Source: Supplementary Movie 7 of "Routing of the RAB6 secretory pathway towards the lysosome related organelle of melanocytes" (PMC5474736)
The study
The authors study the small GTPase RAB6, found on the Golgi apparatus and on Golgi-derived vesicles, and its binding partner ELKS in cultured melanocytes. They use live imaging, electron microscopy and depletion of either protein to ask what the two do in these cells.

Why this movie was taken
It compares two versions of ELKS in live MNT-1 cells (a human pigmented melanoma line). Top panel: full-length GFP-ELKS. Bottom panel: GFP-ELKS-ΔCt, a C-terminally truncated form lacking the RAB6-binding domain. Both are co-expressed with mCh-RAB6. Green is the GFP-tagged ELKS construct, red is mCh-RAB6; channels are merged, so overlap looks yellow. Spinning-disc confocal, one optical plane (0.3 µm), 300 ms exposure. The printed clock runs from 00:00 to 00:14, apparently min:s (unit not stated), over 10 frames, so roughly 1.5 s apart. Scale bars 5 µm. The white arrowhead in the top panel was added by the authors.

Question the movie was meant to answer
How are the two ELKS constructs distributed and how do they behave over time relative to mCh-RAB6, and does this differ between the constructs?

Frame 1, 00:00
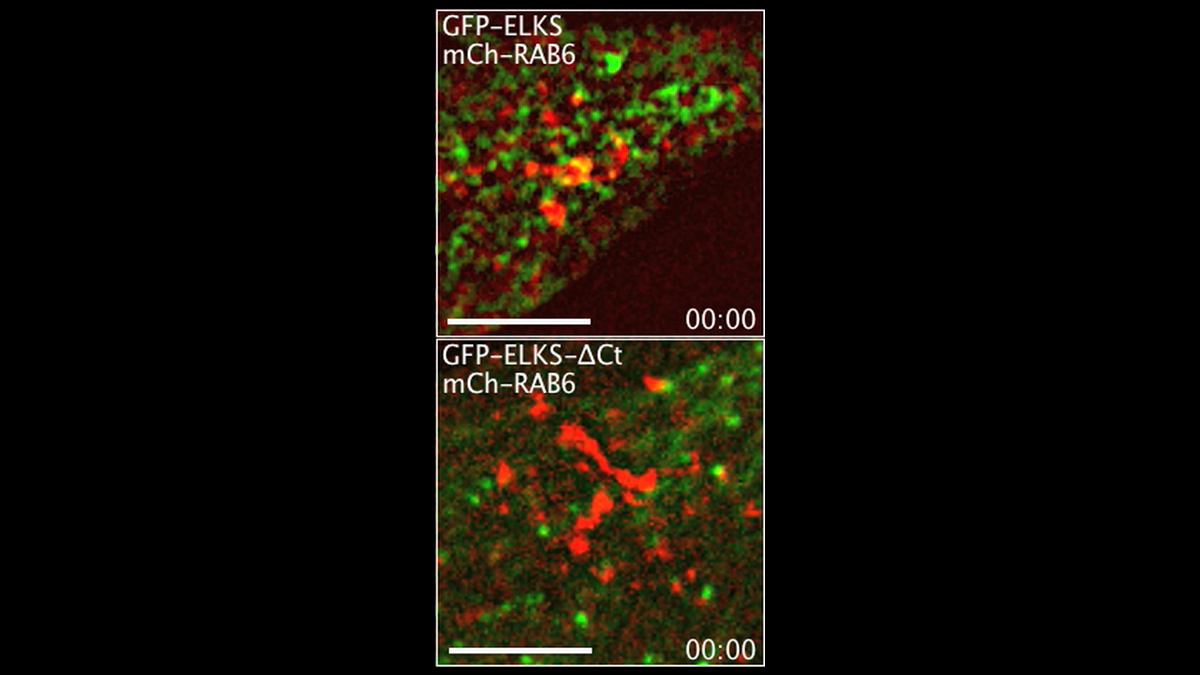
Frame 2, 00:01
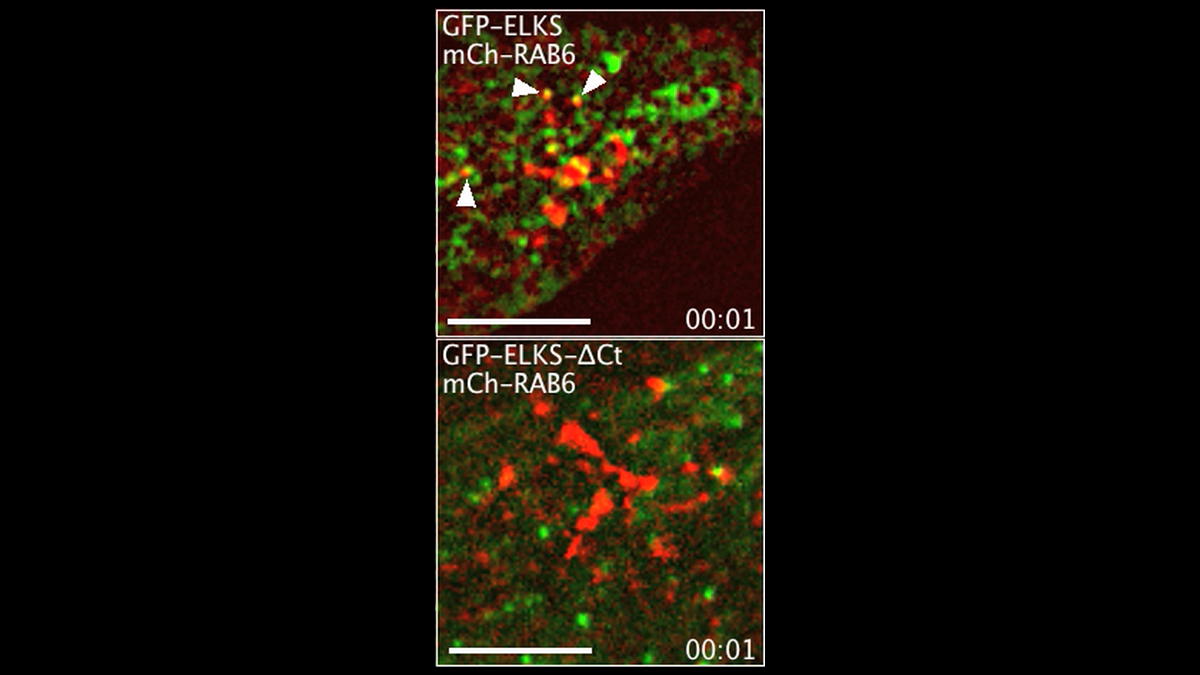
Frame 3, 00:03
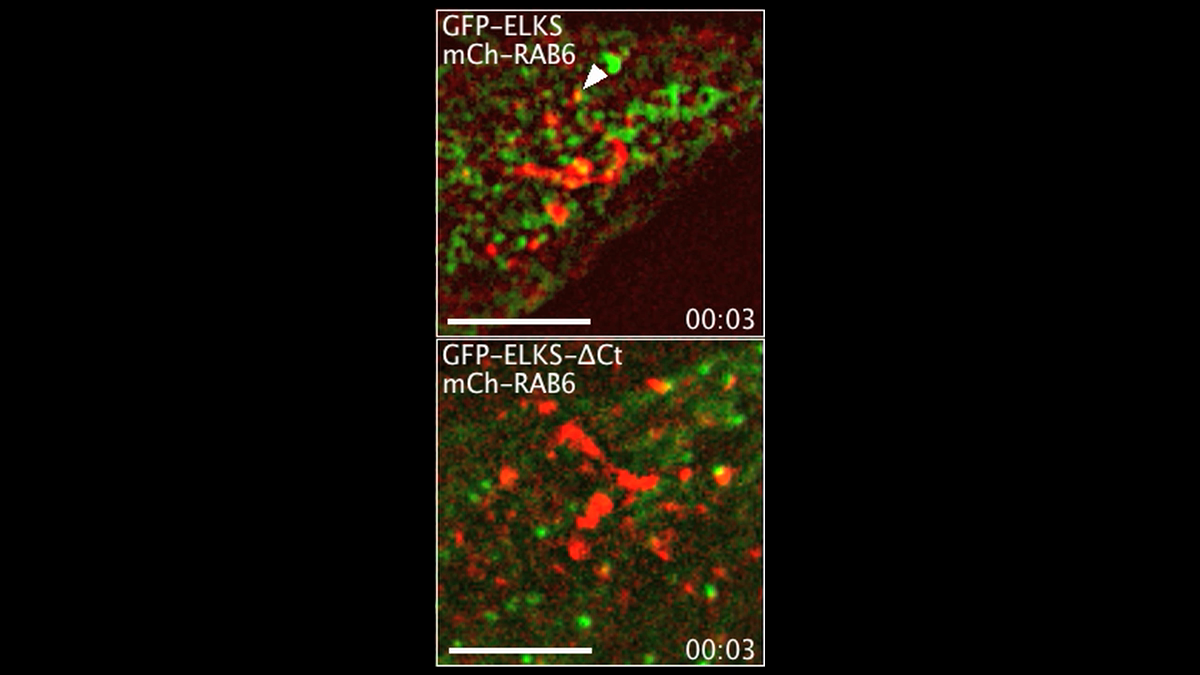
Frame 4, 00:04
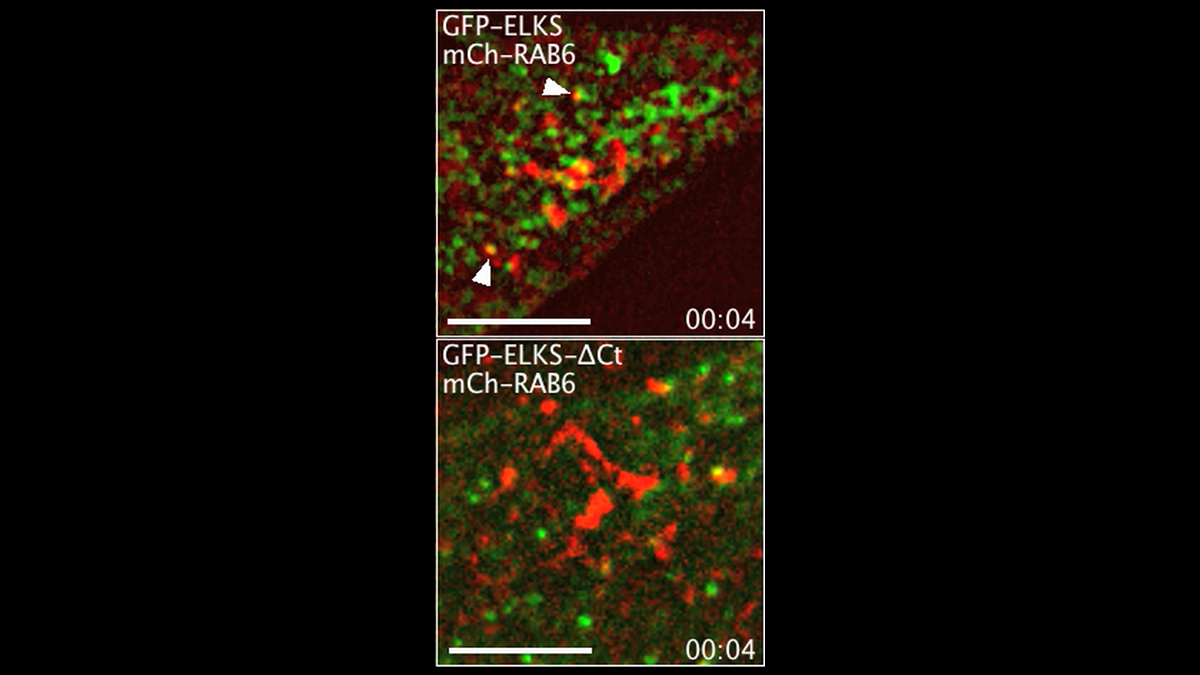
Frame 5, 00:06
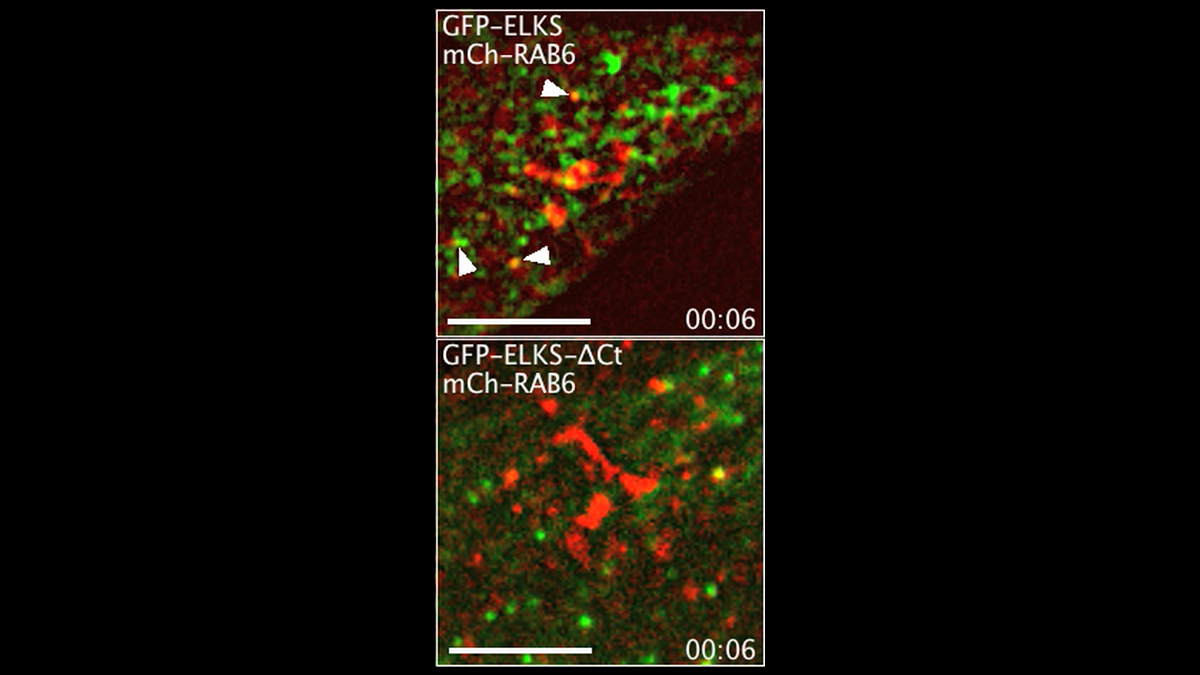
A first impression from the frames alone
RAB6 leaves a long-lived pairing while ELKS stays, and RAB6 may revisit the same patch. Seen: both proteins share one nearly fixed spot from 00:00. RAB6 weakens at 00:09 and is at background by 00:11, while ELKS remains. A weak RAB6 spot lies beside the same patch at 00:12. Known: ELKS scaffolds bind RAB6 and promote docking and fusion in other cells. Inference: the patch could be a reusable platform where a carrier is held for seconds before it fuses or sheds RAB6. Loss of one channel with retention of the other argues against a whole-spot focus shift, but a carrier stacked above or below the patch could leave the plane alone. The 00:12 return is weak.

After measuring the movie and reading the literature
A docked RAB6 carrier fades beside ELKS
In one melanoma cell one RAB6-marked spot, probably a transport vesicle, sat beside an ELKS patch for about eight to nine seconds and then faded while ELKS stayed, which fits known vesicle docking; a faint later RAB6 spot nearby cannot be told apart from the same vesicle drifting or from chance.

What cannot be tested comes first. The movie has no cargo, no melanosome marker and one optical plane, so it cannot show whether RAB6 was shed, the carrier fused, or it left. The one reuse test available, revisits against random positions, showed no enrichment.

One event is real. In the full-length ELKS cell, a bright RAB6 spot stays within about 0.2 µm from 00:00 to 00:08, roughly halves at 00:09 and is near background at 00:11, while ELKS signal remains beside it. Steady means and sharpness exclude bleaching or global defocus. This is 1 event at 1 site in 1 cell, and it starts before the movie.

Several measurements go against the platform reading. ELKS retention is expected: random sites with steady ELKS up to 00:09 keep it 96% of the time. The patch is not fixed; its peak shifts about 0.25 µm. RAB6 spots outside the Golgi in this cell have ELKS nearby in 6 of 14 cases, against 0-5 of 14 with shifted ELKS, no clear excess. In the truncated-ELKS cell a RAB6 structure and an ELKS-ΔCt spot stay paired in 10 of 10 frames, so long pairing does not show binding.

The return at 00:12 is above noise but lasts one frame at that strength and is displaced. A spot that bright falls near a random point in 5.9% of three-frame windows and 5.6% at stable ELKS. A single dim carrier drifting across the plane, or a passer-by, explains it as well.

Movie 5 has no ELKS channel. Two near-fixed RAB6 spots there vanish after long dwells, one in a single frame next to a melanosome; a third apparent case was label text. None of 5 endings returned to within 10 px, though at one a spot reappeared slightly displaced.

The simplest account, inferred, is a paused or docked RAB6 carrier that moved off, left the plane or lost RAB6. The paper reports pauses averaging 5.4 s, fewer without ELKS, and prefers kiss-and-run. Fig. 4i and Supplementary Fig. 4 show only stills of co-distribution.

The wider idea is in print: stationary ELKS1 catching mobile Rab6 in axons, RAB6/ELKS secretion hotspots, ELKS1 condensates capturing Rab6 vesicles and Rab6a vesicles docking for seconds near LL5β patches. Only reuse of a single small patch would be new, and it is not supported here.

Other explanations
1. Fusion or RAB6 shedding at the patch: about 15%. For: RAB6 falls while ELKS stays. Against: no cargo reporter; authors favour kiss-and-run without vesicle consumption.

2. Chance neighbours, no functional pairing: about 25%. For: 6 of 14 against shifted controls of 0-5 of 14; a random point has ELKS within 8 px in at least 9 of 10 frames for 3.4% of points; ΔCt pair in 10 of 10 frames. Against: the authors' arrowheads mark this pair, and small shared shifts of position.

Accounts of the 00:12 spot (separate scale):
a. Same carrier wobbling along the patch or across the plane, about 50%. For: peaks at 00:09-00:14 lie within 0.4 µm and ELKS shifts similarly; a displaced RAB6 reappearance is seen once in Movie 5. Against: the 00:11 peak (36) is at a level reached in 30% of random windows.
b. Unrelated passing carrier, about 40%. For: 5.9% by chance, no enrichment at ELKS, site chosen after the fact; at about 0.9 µm/s a carrier moves about 38 px per frame, so identity is lost.
c. True reuse of the patch, about 5-10%. No replicate.

Bleaching, global defocus or display change as the main cause: excluded by steady means and sharpness. Local z movement is not excluded.

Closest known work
Nearest: PMC7360120 (opened): in axons ELKS1 is stationary, Rab6 mobile, and Rab6 appears to pause less without ELKS. Same: fixed scaffold, transient RAB6. Differs: neurons.

PMC5474736 (source, opened): same cells, docking and pausing; no ELKS-kept/RAB6-lost event found.

PMC6605799 (opened): RAB6- and ELKS-dependent secretion hotspots at focal adhesions where exocytosis recurs. Same reusable-site idea; plasma membrane, no melanocytes.

PMC4256261 (opened): Rab6a vesicles carrying virus dock for seconds and fuse near LL5β patches; it cites about 80% of events near LL5β or ELKS patches in earlier work.

PMC10267580 (opened): ELKS1 condensates capture Rab6 vesicles and promote NPY release.

PMC11406995 (opened): states Rab6 stays on vesicles until fusion.

Left as new: only repeated use of one small ELKS patch in a melanocyte, which is not established here. Grigoriev 2007 and 2011 seen only as citations.

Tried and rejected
Bleaching, focus, duplicate frames and drift: not the cause. Reuse at other stable ELKS patches: 5 sites only, mostly single-frame red passes, too few. ΔCt "returns" (3) and Movie 5 "returns" (2): linker breaks, the spot never left, discarded. One of 3 near-fixed Movie 5 endings was a label-text artefact on inspection; my earlier counts of 3 and 6 are corrected to 2 and 5. Shifted-channel control for RAB6-ELKS proximity: no clear excess in either cell. The detector does find visible stable spots (Golgi elements in all 10 frames). Literature searches found no report of this exact event in melanocytes.

